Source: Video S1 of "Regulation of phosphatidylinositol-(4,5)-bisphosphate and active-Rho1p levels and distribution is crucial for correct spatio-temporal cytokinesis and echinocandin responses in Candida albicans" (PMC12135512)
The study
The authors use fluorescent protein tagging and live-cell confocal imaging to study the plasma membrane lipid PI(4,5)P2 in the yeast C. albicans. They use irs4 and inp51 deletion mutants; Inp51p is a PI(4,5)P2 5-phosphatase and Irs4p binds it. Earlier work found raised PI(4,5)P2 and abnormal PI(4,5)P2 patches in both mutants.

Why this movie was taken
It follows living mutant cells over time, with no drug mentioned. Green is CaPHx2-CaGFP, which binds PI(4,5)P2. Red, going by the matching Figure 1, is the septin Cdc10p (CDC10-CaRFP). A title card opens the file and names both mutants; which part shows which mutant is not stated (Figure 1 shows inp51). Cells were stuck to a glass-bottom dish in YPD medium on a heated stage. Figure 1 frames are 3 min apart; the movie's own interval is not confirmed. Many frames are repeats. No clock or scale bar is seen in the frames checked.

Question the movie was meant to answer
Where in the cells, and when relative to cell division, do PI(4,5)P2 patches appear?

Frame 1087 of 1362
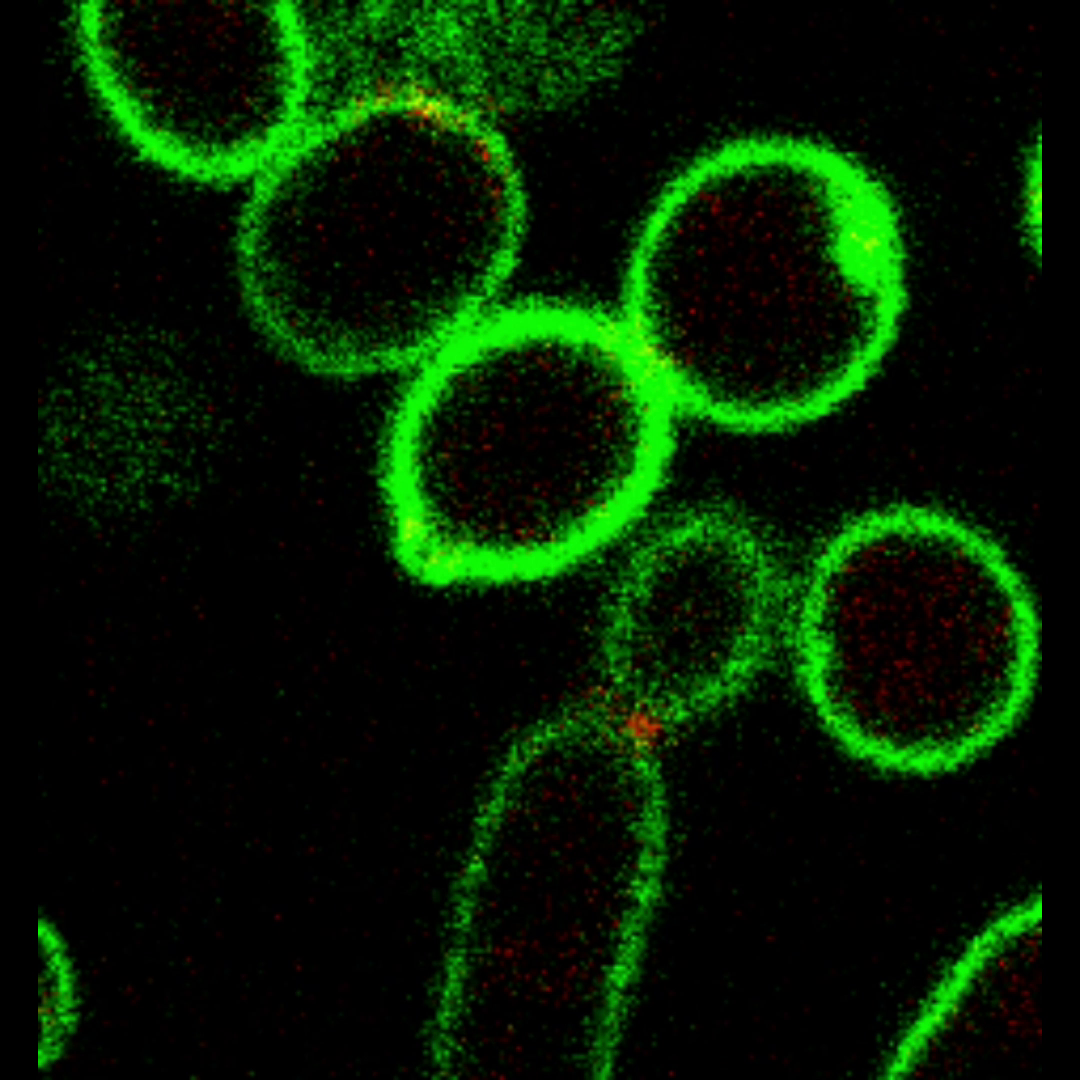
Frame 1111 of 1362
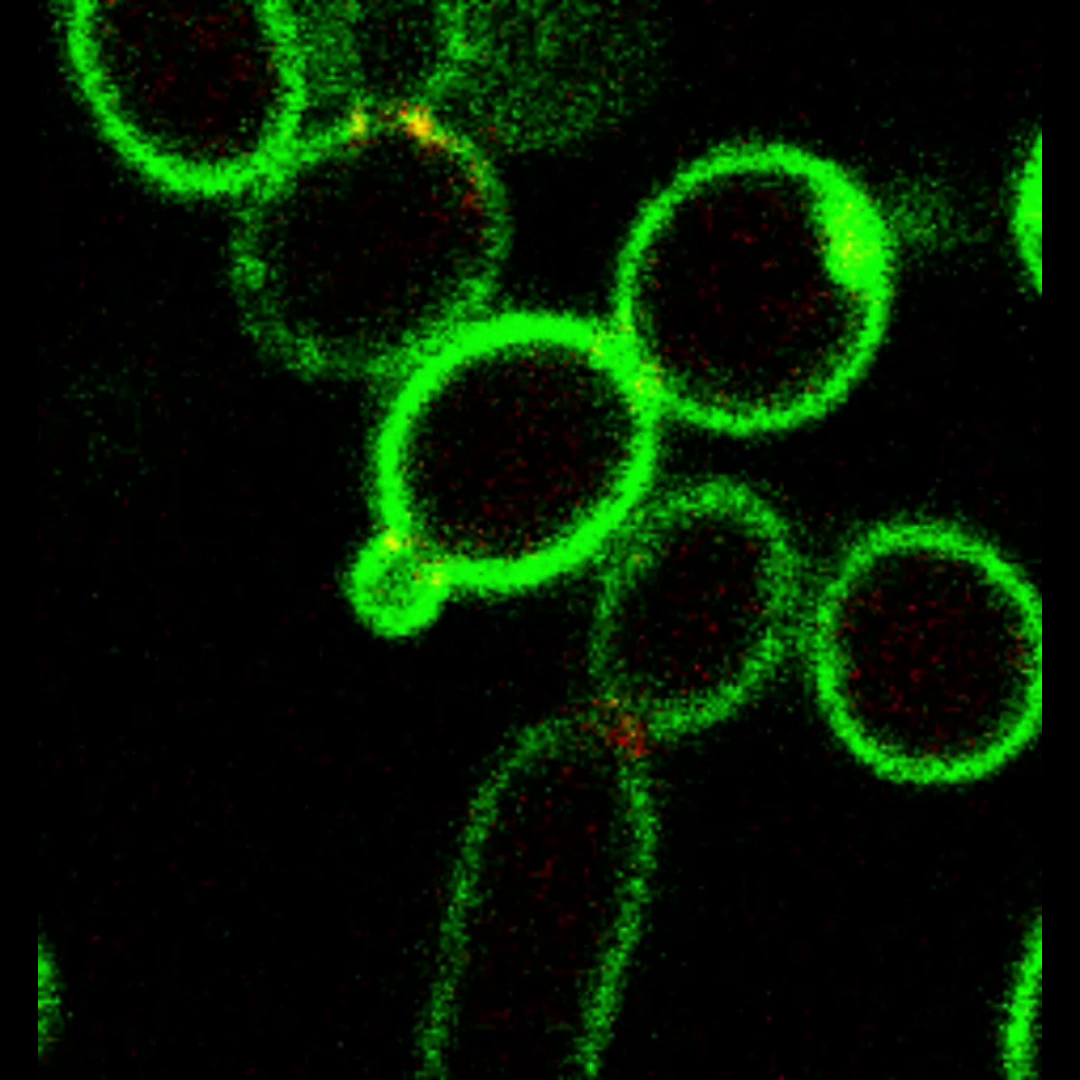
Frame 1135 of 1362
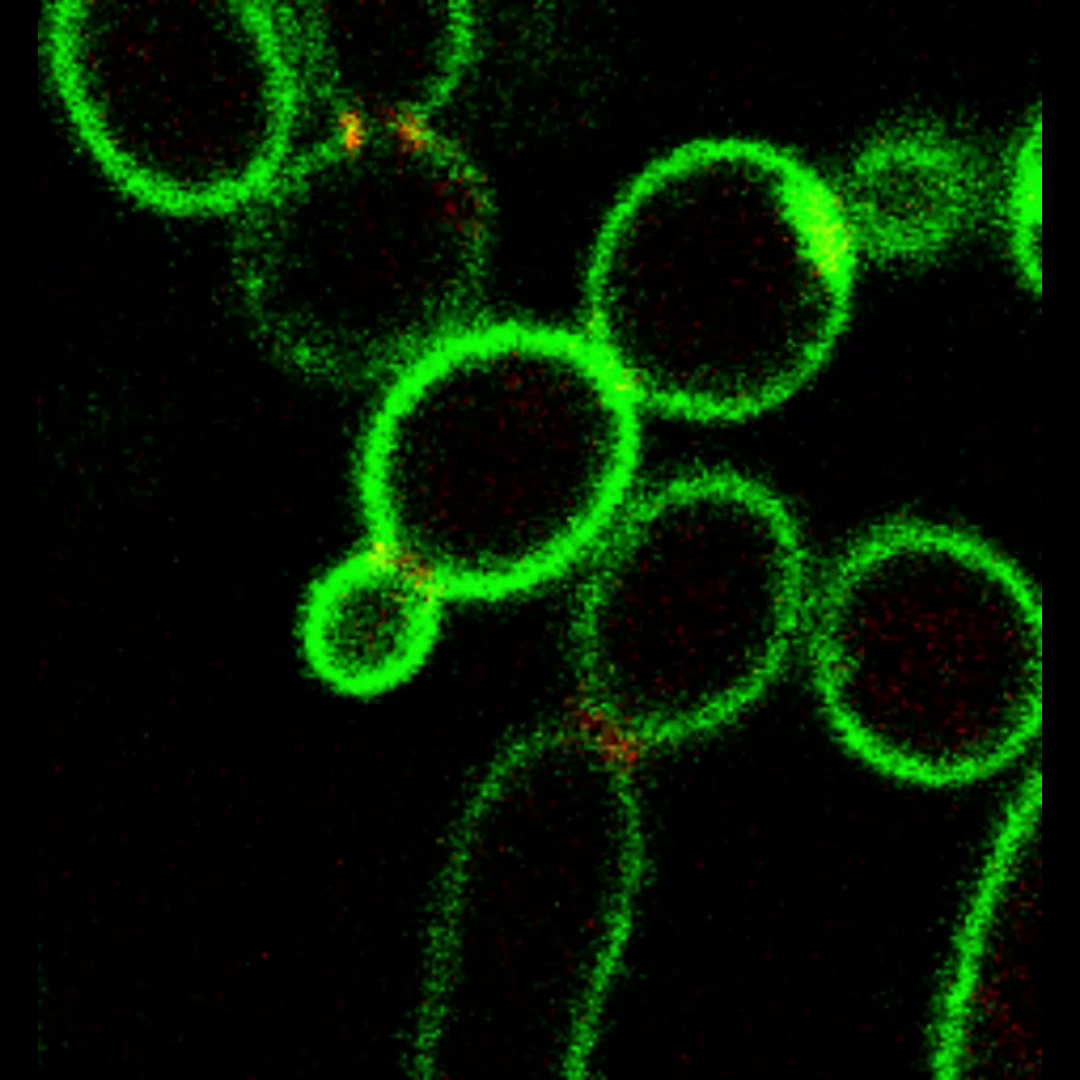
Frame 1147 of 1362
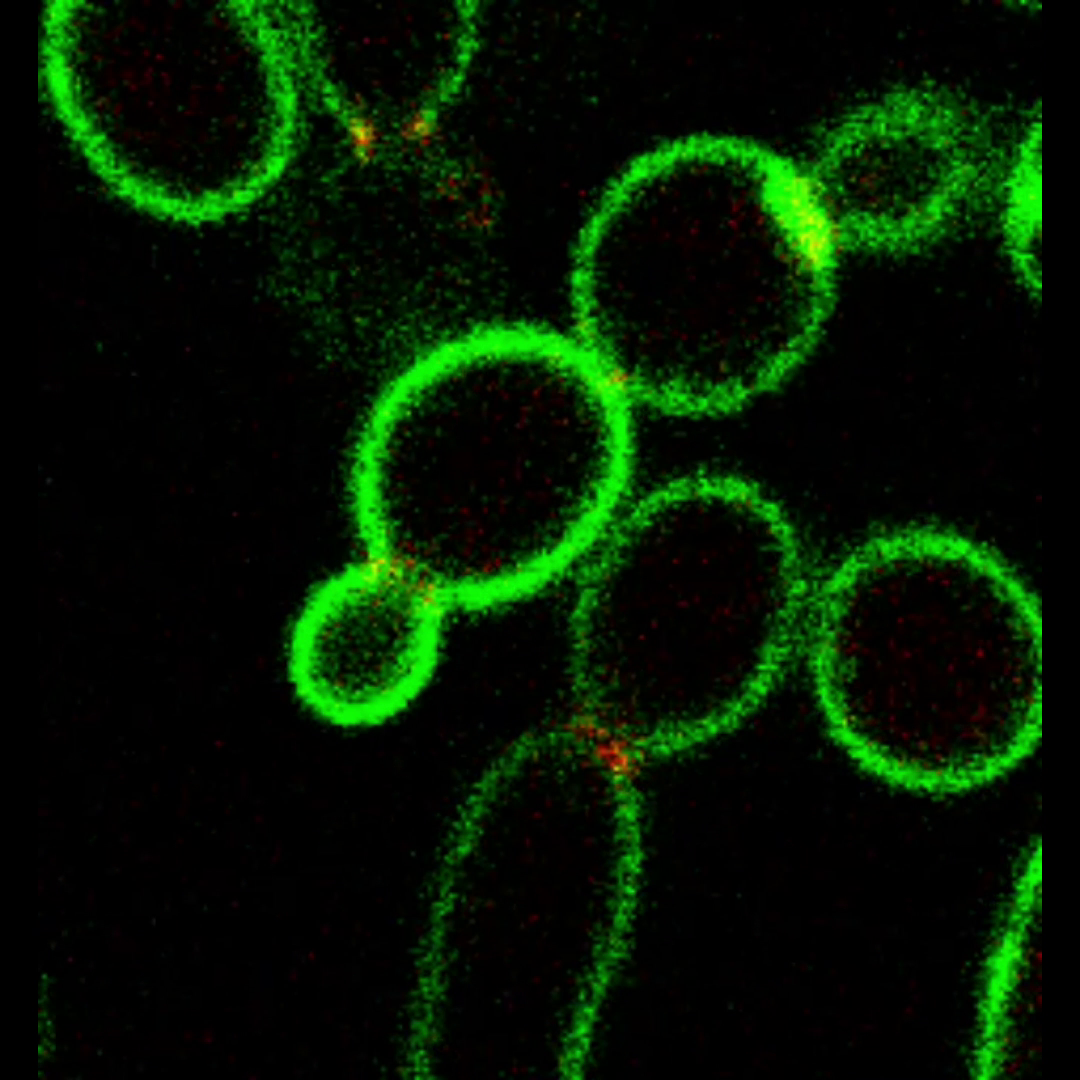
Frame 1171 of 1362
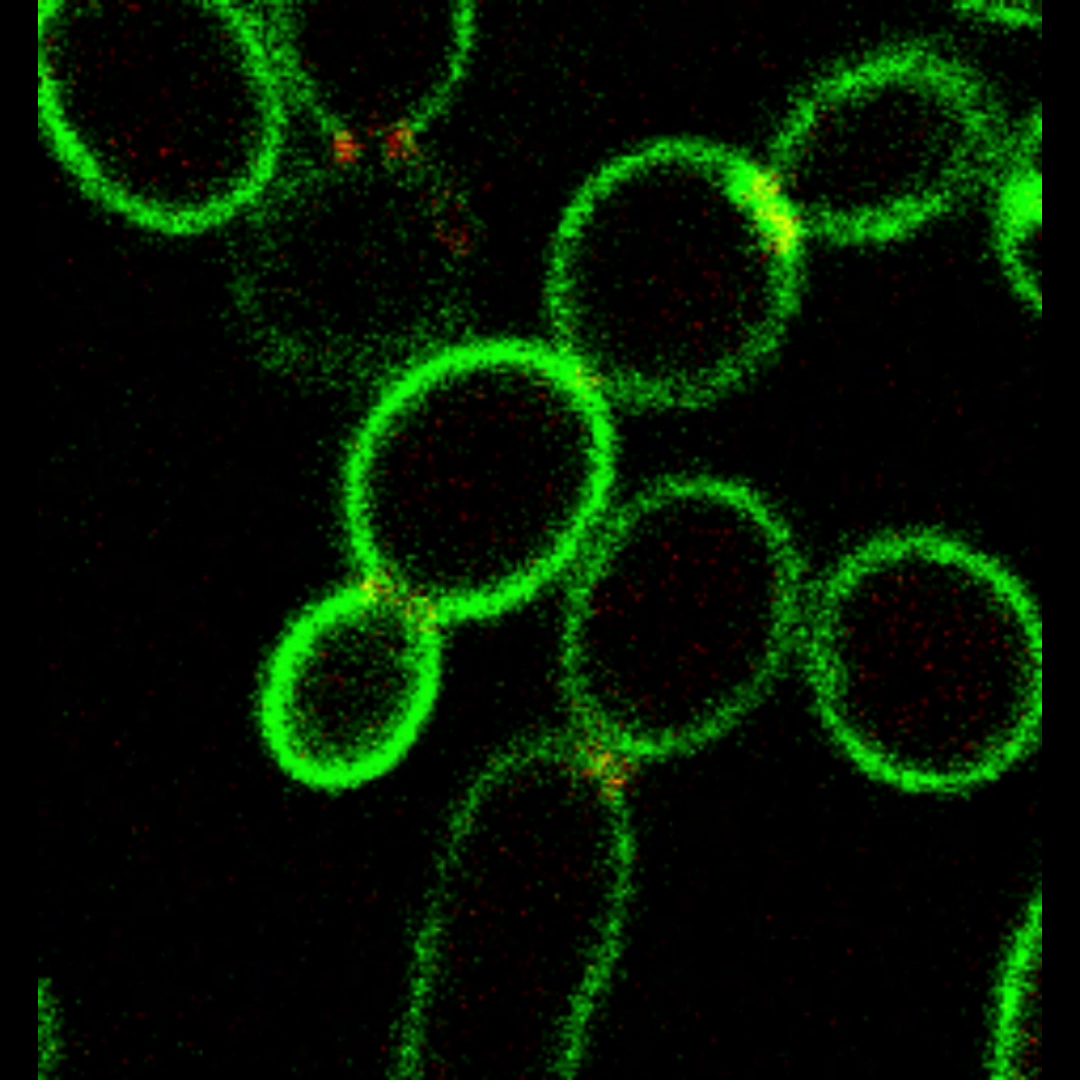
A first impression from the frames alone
A PI(4,5)P2 patch becomes the base of a septin collar and bud, and a second patch later appears across the same neck. The patch is present at 1087, before Cdc10p gathers there. Cdc10p then rises clearly above other equally bright membrane as a bud grows (1111-1195), so bleed-through does not explain it. By 1279-1303 a compact patch sits in the bud beside the same neck. One cortical site therefore hosts a patch, a septin collar, a bud and then a daughter patch. In other yeasts septins can bind PI(4,5)P2, so the patch might bias site choice. Alternatively, both could mark an old division site that is reused. The first patch's birth was not seen.

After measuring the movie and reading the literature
Yeast bud grows beside an existing membrane-lipid patch
In one of three mutant Candida cells that could be scored, a new bud and its septin ring formed at or next to an abnormal lipid patch that was already there; the other two budded away from their patch, so this looks more like reuse of an old division site than a patch choosing where to bud, though neither cause was tested.

Tests first. To show that a lipid patch guides budding one would need a bud-scar stain, a depth stack, the birth of the patch, and many cells with a wild type. None is available here. The count does not favour the claim: of three patch-bearing cells whose next bud could be placed, one budded at or beside its patch and two elsewhere. A fourth bud, near a patch-bearing daughter in part 1a, has an unresolved parent and could favour it.

What is seen is one cell in part 1b, over 23 real time points. A saturated PI(4,5)P2 patch is there from the start. A bud comes into view outside that cortex, and Cdc10p becomes strong there, its bright area growing from under 90 to about 1,000 pixels. This is not green leaking into red, because an equally saturated cell edge reads about 16 in red.

Two parts of the first reading are too strong. The order is unclear: weak red is already in the patch at the first time point, and the bud began out of focus. And one lasting shared site is not shown. Patch and septin centres agree within 3 degrees early and again at 1195-1219, but lie 7 to 24 degrees apart at 1243-1291. When the patch is bright at 1255-1267 the neck red fades, and when red returns the patch dims. This suggests neighbours at different depths, but a clipped green signal, cell rotation and ring splitting could contribute. The daughter patch appears with the same focus jump, so its birth time is unknown.

Three buds in Video S1 arise with no patch visible in the imaged plane (a check and movie sheets). Four other movies give no clear repeat, but they do not label septins and are short. Some evidence leans the other way: two other patches contain some red, and dimming red weakens the low values in late patches.

My inference is that an earlier division left the patch and that the next bud formed nearby by ordinary bud-site selection. The paper places 94 of 112 patches near division sites and suggests they are remnants of imperfect cytokinesis. In baker's yeast haploids new septins usually form next to the old ring, an analogy only. Chance overlap in projection remains a serious rival.

The daughter patch is the paper's own result, shown in Figure 1 for other cells. What remains is one cell in which an existing patch neighboured the next bud. I did not find that described in the text I read, but the group's 2012 paper could not be read. It is a reason to count, not evidence that patches direct budding.

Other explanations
1. The patch recruits septins or biases bud site (about 12%). For: close angular overlap; septins are reported in these patches by earlier work; small red spots sit in the part 1a right daughter's patch at 823-841 and the edge cell's patch reads red up to 38 +/- 26 at 1087. Against: 2 of 3 scorable patch-bearing cells budded elsewhere; three buds arise with no patch visible in the imaged plane (part 1a 695-700 and 778, part 1b centre cell; a check and movie sheets); this mother patch at 1267 and the daughter patch read only about 16-19 in red, although red dimming weakens that.
2. Chance nearness, or a neck above or below the patch (about 25%). For: the bud starts out of focus; patch and neck red peak at different focus positions; the patch spans about 45-55 deg of rim, so chance overlap is easy. Against: the same angle early and at 1195-1219.
3. The patch is normal build-up at an incipient bud site (about 8%). For: weak red already at 1087. Against: it is thick, intrudes into the cell and remains on the mother at 1267; the patch-free buds in the same movie show no such body.
Bleed-through from green: excluded.

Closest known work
Nearest opened: PMC12135512 (source): neck-side patches at cytokinesis, Cdc10p co-localisation from earlier work, remnant idea. Left as new: only the observation, in one cell, that an existing patch lay at or beside the next bud's neck.
PMC10617600 (opened at matching passages): in S. cerevisiae, new septins appear next to the old septin ring in 95% of wild-type cells (n=60). Same: new septins beside an old division site. Differs: species, no lipid patch; its axial rule is for haploid a and alpha cells, so it is only an analogy here.
PMC12173370 (opened at matching passages): review stating that septins, PI(4,5)P2 and chitin co-localise in irs4/inp51 patches. Differs: no time order, no bud site.
PMC3421880 (attempted, not in the open collection, not read) and PMC4879351 (not opened): earlier work by the same group on PI(4,5)P2 and septins; either might already show this.

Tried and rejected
Bleed-through: rejected with the equally saturated centre-cell rim. Repeated frames: reduced to 23 real time points. Drift: handled by fitting the round cell's rim; not trusted after 1291, when the cell leaves focus. Green intensity over time: not used, because clipped and dimming. A steady drift apart of patch and neck: dropped, because the centres re-coincide at 1195-1219. Bud belonging to the edge cell: unlikely, because the red collar lies on the round cell's rim at 1123-1243; the edge cell's patch has some red (up to 38) but no growing collar. A distal septin site on part 1a's right daughter: suspected, unresolved, not counted. Statistical enrichment of buds at patches: not possible with 3 scorable cells and no scar stain.

